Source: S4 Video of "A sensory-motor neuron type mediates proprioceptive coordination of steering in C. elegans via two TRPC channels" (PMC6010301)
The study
The authors ask whether the TRPC channel genes trp-1 and trp-2, and the SMD head neurons, have a role in how worms sense and control head bending during forward crawling.

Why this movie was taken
It is the double-mutant counterpart of a wild-type recording (S3 Video). A young adult trp-1 trp-2 (sy690 sy691) worm moves freely on a 2% agarose pad under a coverslip, filmed with a 20x objective. Single greyscale panel, labelled "trp-1 trp-2". The signal is the calcium sensor GCaMP3 (brighter when calcium rises), driven by flp-22p-Δ4, which labels the SMD neurons and also ASG and CEP or URX. SMDD cell bodies lie ventrally, SMDV cell bodies dorsally; the caption says white arrowheads mark them at the start. The caption gives dorsal as up and ventral as down, but the head points towards the top in the frames available, so the dorsal side in each frame is uncertain. No clock or scale bar is visible in those frames; playback speed is not stated.

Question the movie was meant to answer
In the double mutant, how does brightness in the SMDD and SMDV cell bodies behave over time, and how does it relate to head bending?

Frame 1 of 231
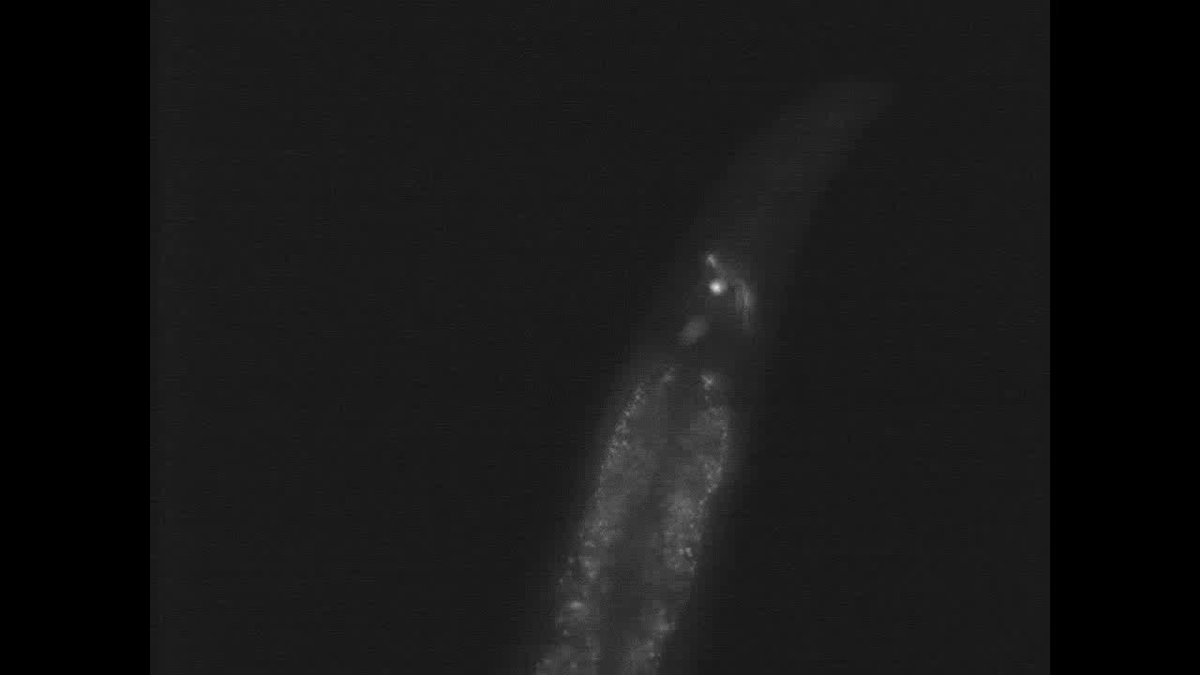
The system is a steering circuit in the worm's head. Four cholinergic SMD motor neurons send processes into the nerve ring, where they synapse onto head muscle, and then back along the body. In wild type, the SMDD pair mainly drives dorsal head muscle and the SMDV pair ventral muscle, so alternating activity can help swing the head. Their long processes are also candidates for sensing bend. TRP-1 and TRP-2 are TRPC subunits that could pass cations, including calcium, when a bend deforms the neuron. With both genes mutated, the movie asks whether SMD calcium still rises and falls with bending.

Here the head is gently curved, its tip turned away from the side carrying the brightest soma. That compact cell body, with a short labelled stretch just in front of it, lies in the nerve-ring region. Fainter, streaky signal on the opposite side is probably neurites or defocused cells, and the dim oval behind could be another soma or pharyngeal tissue. No arrowheads are visible and ASG and CEP or URX also carry the sensor, so I can't assign SMDD or SMDV yet. Brightness in one frame also mixes calcium with expression level and focus. The paired granular bands behind are intestinal cells, autofluorescing from gut granules on either side of the darker lumen.

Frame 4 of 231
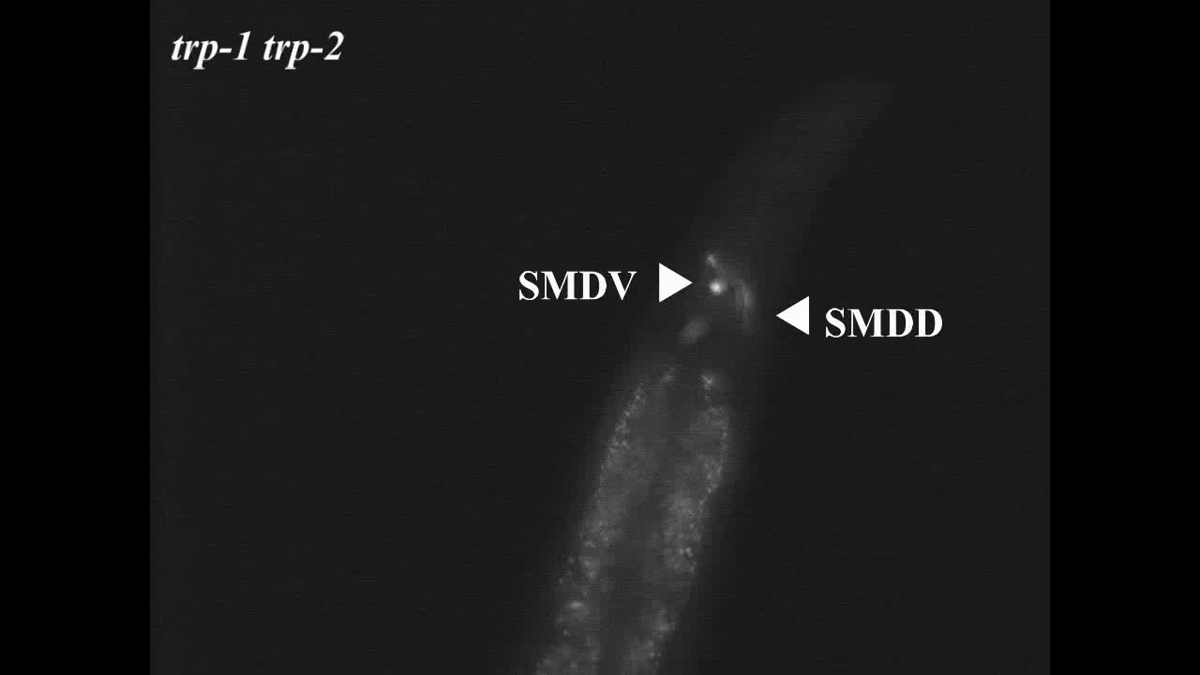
Neither the head posture nor the SMD calcium signal changes over this interval. The worm is probably shown as a held image while the labels appear, so its stillness says nothing about how the mutant neurons behave.

The labels do settle the anatomy. The bright compact soma is SMDV, and SMDD lies at the faint, streaky signal across from it, which I had left open as neurites or defocused cells. Because SMDV cell bodies sit dorsally and SMDD ventrally, the head is bent ventrally, toward the SMDD side. SMDV mainly drives ventral head muscle, so a brighter SMDV during a ventral bend is the pairing expected in wild type, and it would fit SMDV being active here even without TRP-1 and TRP-2. That is only a guess: SMDD looks out of focus, and SMDV could simply hold more sensor or have steadily high calcium. The test is whether SMDV dims and SMDD brightens when the head swings dorsally.

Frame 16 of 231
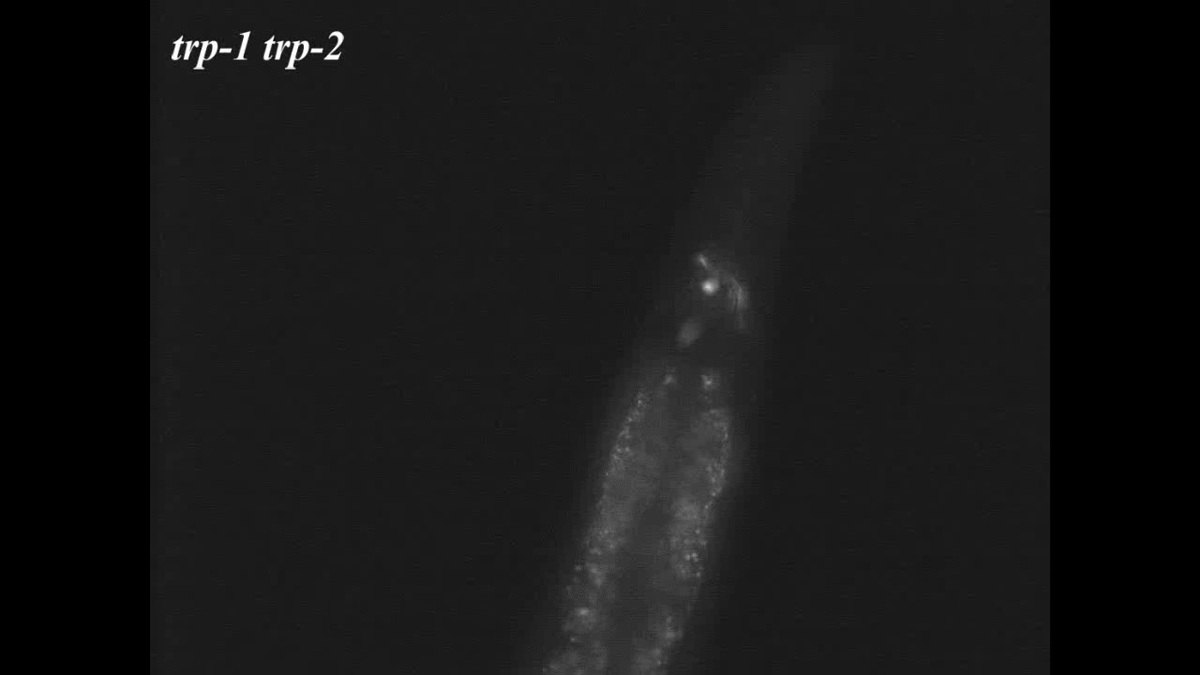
The worm is unwinding its ventral head bend. Once the held image gives way to motion, the head tip swings dorsally, toward the SMDV side, by roughly 10 degrees, and the head is nearly straight by the end. The gut barely moves, so this is mostly head bending rather than crawling. Ventral head muscle is probably relaxing while dorsal muscle shortens; the mutant can still produce this swing, though SMD need not be the only driver, since RMD and other head motor neurons also reach these muscles.

The SMDV soma dims slightly, by somewhat under a tenth, as the ventral bend relaxes. That is the direction expected in wild type, where SMDV calcium rises with ventral and SMDD calcium with dorsal bends [PMC4854516], but a change this small could also come from a slight softening of focus. The SMDD-side streaks keep the same brightness, so SMDD gives no sign of rising yet. The head has not yet bent dorsally, so neither neuron has been properly tested.

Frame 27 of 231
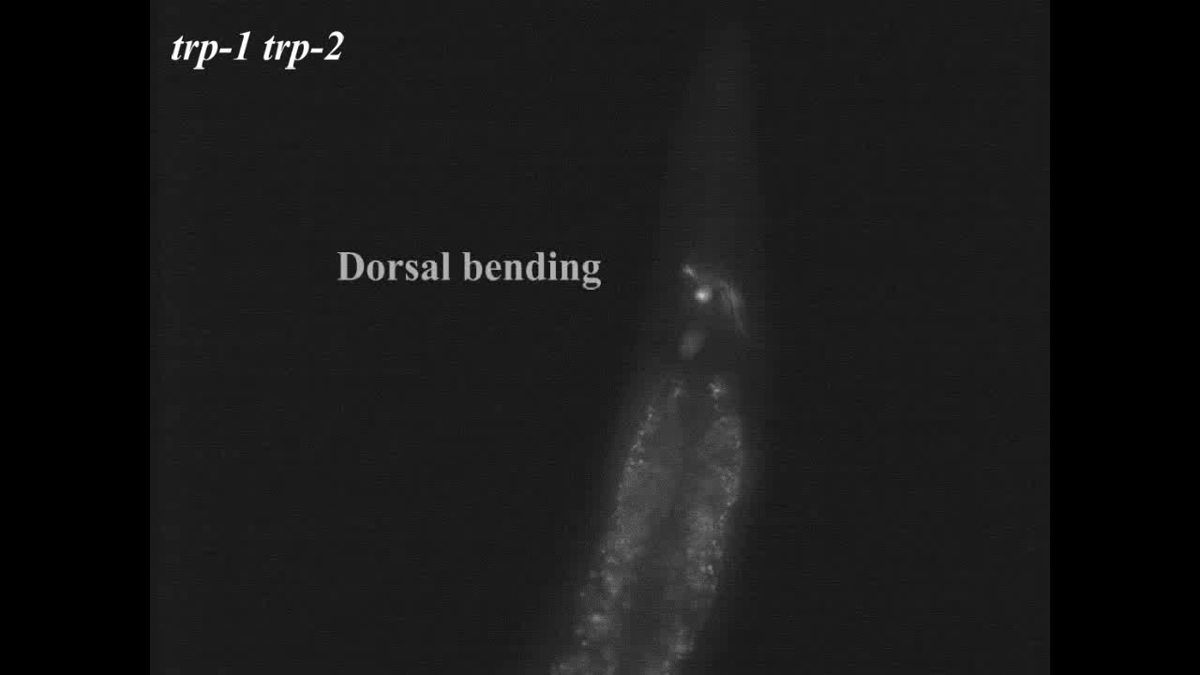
The head completes its swing through straight toward a shallow dorsal bend. It turns steadily by about another 15 degrees, and its tip now just leans toward the SMDV side of the body axis; the "Dorsal bending" label confirms the direction. The trunk rotates against the head while the gut slips back slightly. Dorsal head muscle is presumably shortening as ventral muscle lengthens, so the double mutant can still make this movement.

This is the first test of coupling. In wild type, SMDD calcium should rise and SMDV calcium fall on the way to a dorsal bend. The SMDV soma does dim a little more and now sits about a tenth below its level in the opening ventral bend, in the expected direction. The SMDD side does not rise: its streaks look longer and, if anything, fainter, probably as the ventral side stretches. So far SMDV behaves roughly as in wild type and SMDD does not, but the bend is still shallow and SMDD's soma cannot be made out among the streaks.

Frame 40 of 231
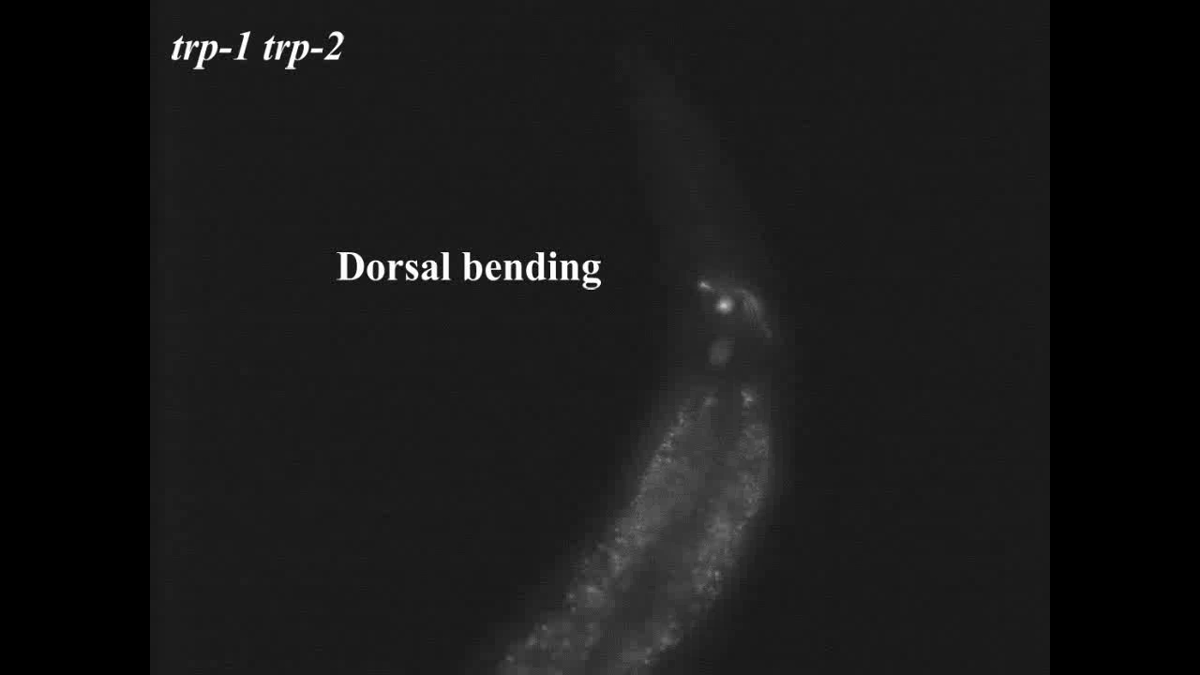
The worm deepens its dorsal bend and extends it backward. From a nearly straight posture, head and anterior trunk now form one continuous curve, concave on the dorsal (SMDV) side. The bend builds evenly, by nearly 30 degrees. Dorsal muscle is probably contracting from the head into the front of the body, so without TRP-1 and TRP-2 the worm can still build a strong bend and engage the trunk, where other motor neurons drive the muscle.

This tests coupling better than the shallow bend did. The SMDV soma stays at the low level it had reached on the way here, the state expected of SMDV in a wild-type dorsal bend. The ventral side fails the test: no compact SMDD soma lights up there, and the streaks stay as faint as before while the head bends well toward dorsal. The missing dorsal-bend response is therefore SMDD's, although an SMDD soma lying out of focus could still hide a small rise.

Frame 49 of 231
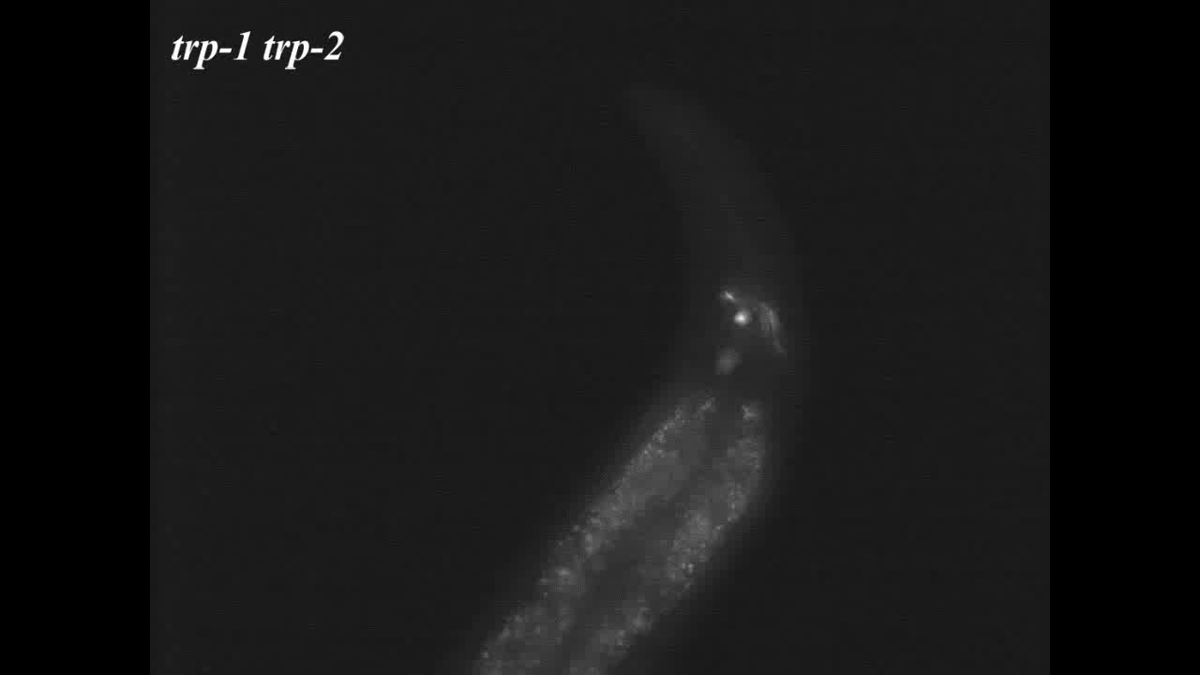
The worm keeps deepening its dorsal bend, slowing as it nears its limit. The angle between head and trunk sharpens around the nerve-ring region, while the trunk farther back looks straighter, so most of the curvature now sits at the head and neck. The front of the gut barely shifts, so this is bending with little forward progress. Dorsal head and neck muscle is probably still shortening, driven at least partly by other head motor neurons such as RMD.

SMDV remains in its low state. Its soma becomes narrower and its centre brighter, but its total light stays almost unchanged, so it is mostly sharpening into focus rather than gaining calcium. The SMDD-side signal resolves into finer parallel lines and its front part brightens slightly, again as focus improves; the rear part, where the label placed SMDD, stays at background. With the bend at its deepest and focus better than before, no SMDD soma appears, which strengthens the case that SMDD fails to respond. The return swing toward ventral is the next test.

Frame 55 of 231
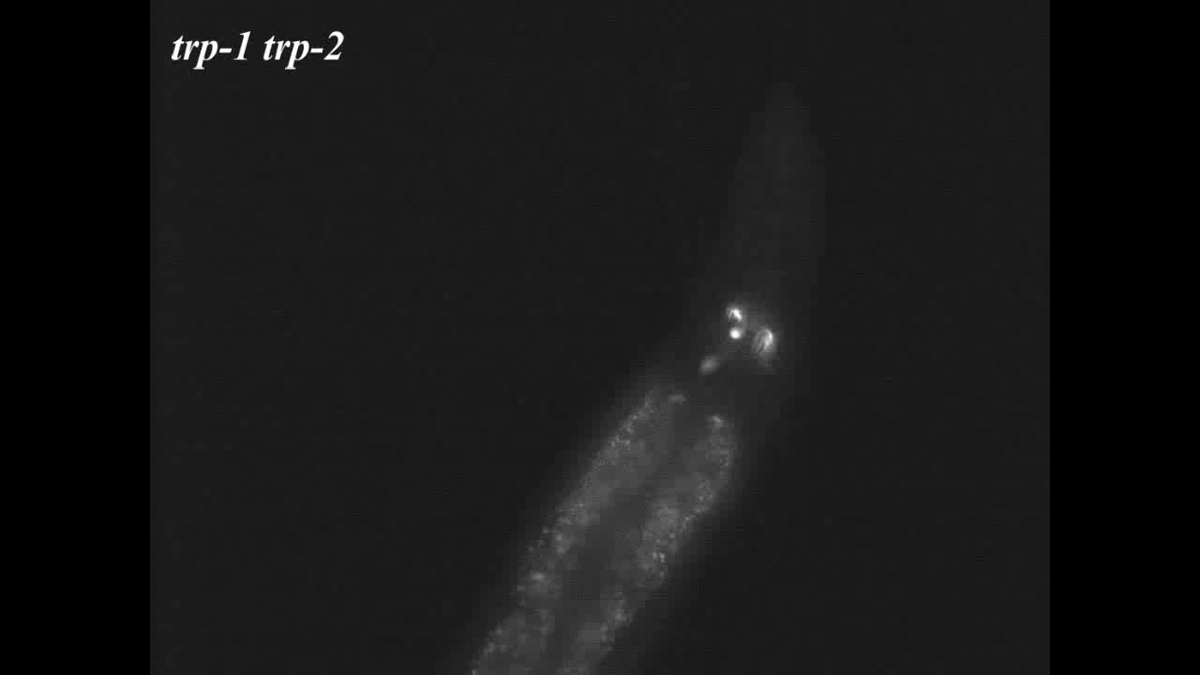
The worm reverses its head movement and unwinds much of the dorsal bend. The head tip swings about 25 degrees toward ventral, mostly late in the interval, leaving the head itself nearly straight but still angled dorsally relative to the trunk. Dorsal head muscle is probably relaxing while ventral muscle shortens. The gut front slips slightly backward, so the swing is not driving forward progress.

The SMDV soma now brightens, by nearly a fifth in total light, on the way toward a ventral bend, as expected in wild type. The process ahead of it brightens far more, into a hook, and the SMDD-side streaks become brighter, shorter and looped. Light summed over the whole nerve-ring region rises by more than half while the gut stays constant, so focus alone is an unlikely cause, although the oval soma behind does sharpen too. The rise therefore probably includes calcium entering neurites. On the ventral side it runs opposite to what SMDD should do; since SMD neurons innervate muscle on the side opposite their somata [PMC4854516], these could be SMDV's own processes rather than SMDD's.

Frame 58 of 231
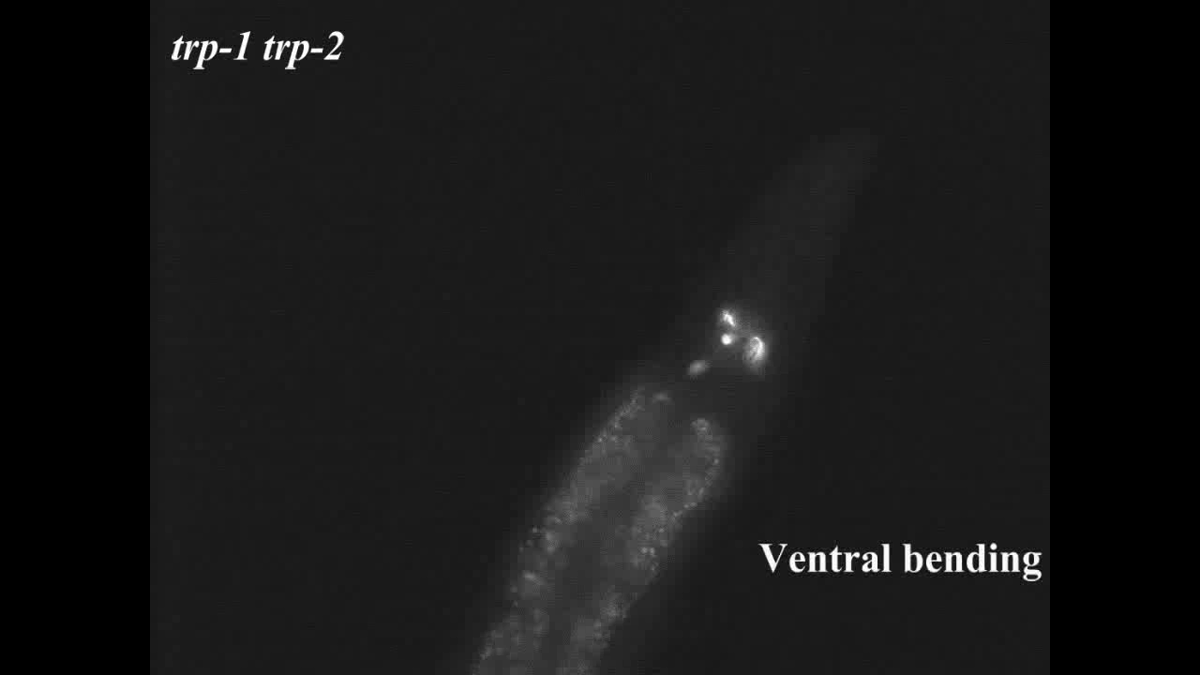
The worm completes its return from the dorsal bend: the head swings quickly, by about 20 degrees, toward ventral and lines up with the trunk, and the tip just begins to curve ventrally. The "Ventral bending" label therefore marks the direction of the swing more than a deep ventral posture. Ventral head muscle is presumably shortening as dorsal muscle lengthens, and the gut front slips slightly backward again, so the double mutant reverses its bend without moving forward.

The SMDV soma brightens further and the SMDD-side loop grows brighter and fuller. For SMDV this is the expected wild-type direction. For SMDD it is the wrong one, because SMDD should be falling here. The gut does not brighten and the oval soma changes little, which again argues against a general focus shift. Neurites bunching on the shortening ventral side could add to the loop's brightness, and SMDV's processes may lie within it, so the loop need not report SMDD.

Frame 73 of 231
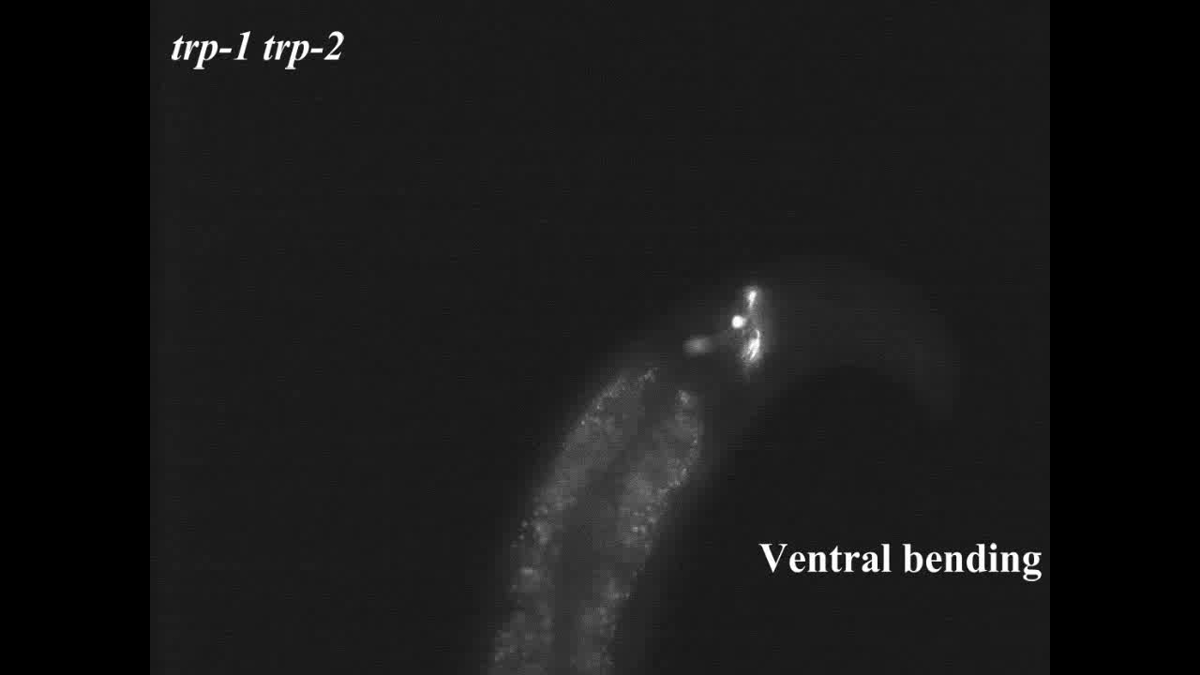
The worm drives the head into a deep ventral bend, starting at the tip. Curvature then spreads back through the head to the neck and front of the trunk, quickly at first and more slowly once the head has hooked round by about 70 degrees. The gut front edges forward, so this swing comes with slight forward progress. Ventral muscle is probably contracting in sequence from head to trunk, so the double mutant makes large bends in both directions, with SMD possibly only one of several drivers.

The SMDV soma brightens strongly as the bend deepens: its light is now about two-thirds above its level in the deep dorsal bend, and its centre has reached the top of the display range, so the true rise is larger. SMDV calcium thus still rises with ventral bending without TRP-1 and TRP-2. The process ahead of SMDV and the SMDD-side streaks brighten early and then hold steady. SMDD should be low in this posture, so the ventral streaks either report SMDD out of phase or are mainly other neurites, including SMDV's. A faint link appears between the oval soma and SMDV as the tissue tilts.

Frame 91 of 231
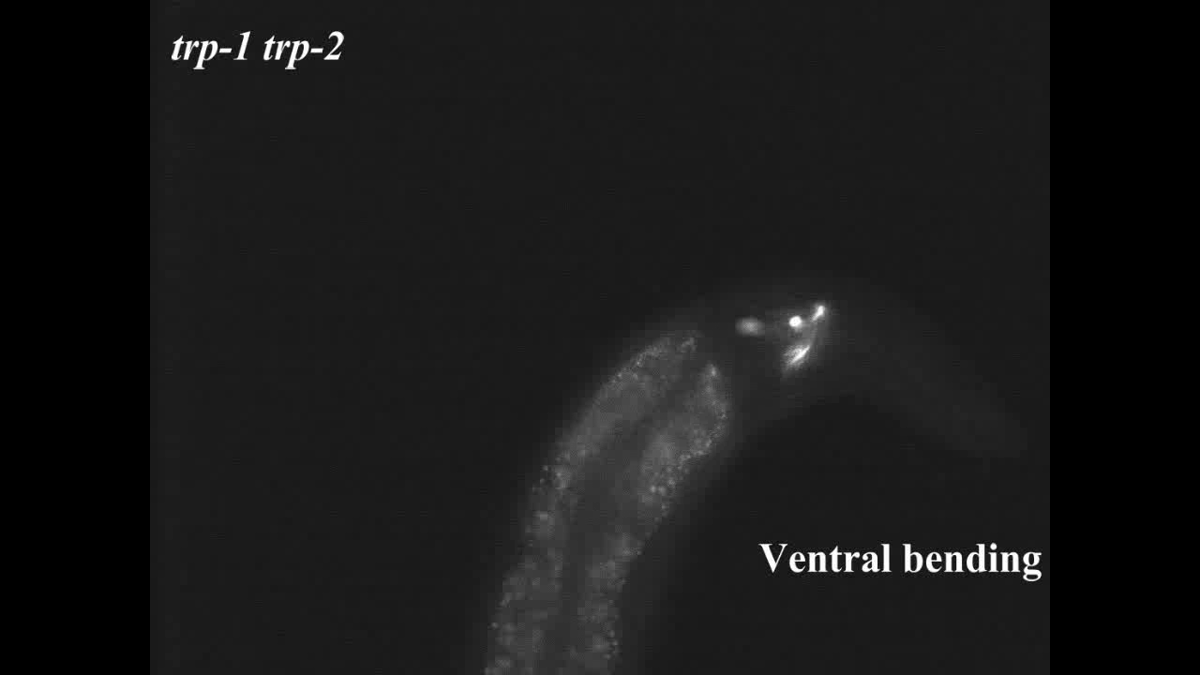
The worm crawls forward through its ventral bend and then starts to open the front of it. At first the gut and nerve ring advance while the head stays hooked; later the tip swings outward toward dorsal, fastest at the end, leaving the head almost straight while the neck and front trunk still curve ventrally. The gut advances by about a sixth of the distance from nerve ring to nose. The bend is therefore passing backward along the body, as in normal forward crawling, so the double mutant can still propagate it. Ventral muscle at the tip is probably relaxing while ventral muscle farther back stays shortened. "Ventral bending" now describes the neck better than the tip.

The SMDV soma stays at its bright plateau through the hooked phase, partly clipped by the display, and its total light slips only slightly as the tip opens. The process ahead of SMDV stays bright too. The SMDD-side streaks fan out and begin to dim. So SMDV calcium stays high as long as the ventral bend is held, as expected in wild type, and nothing on the ventral side rises as the tip turns back toward dorsal.

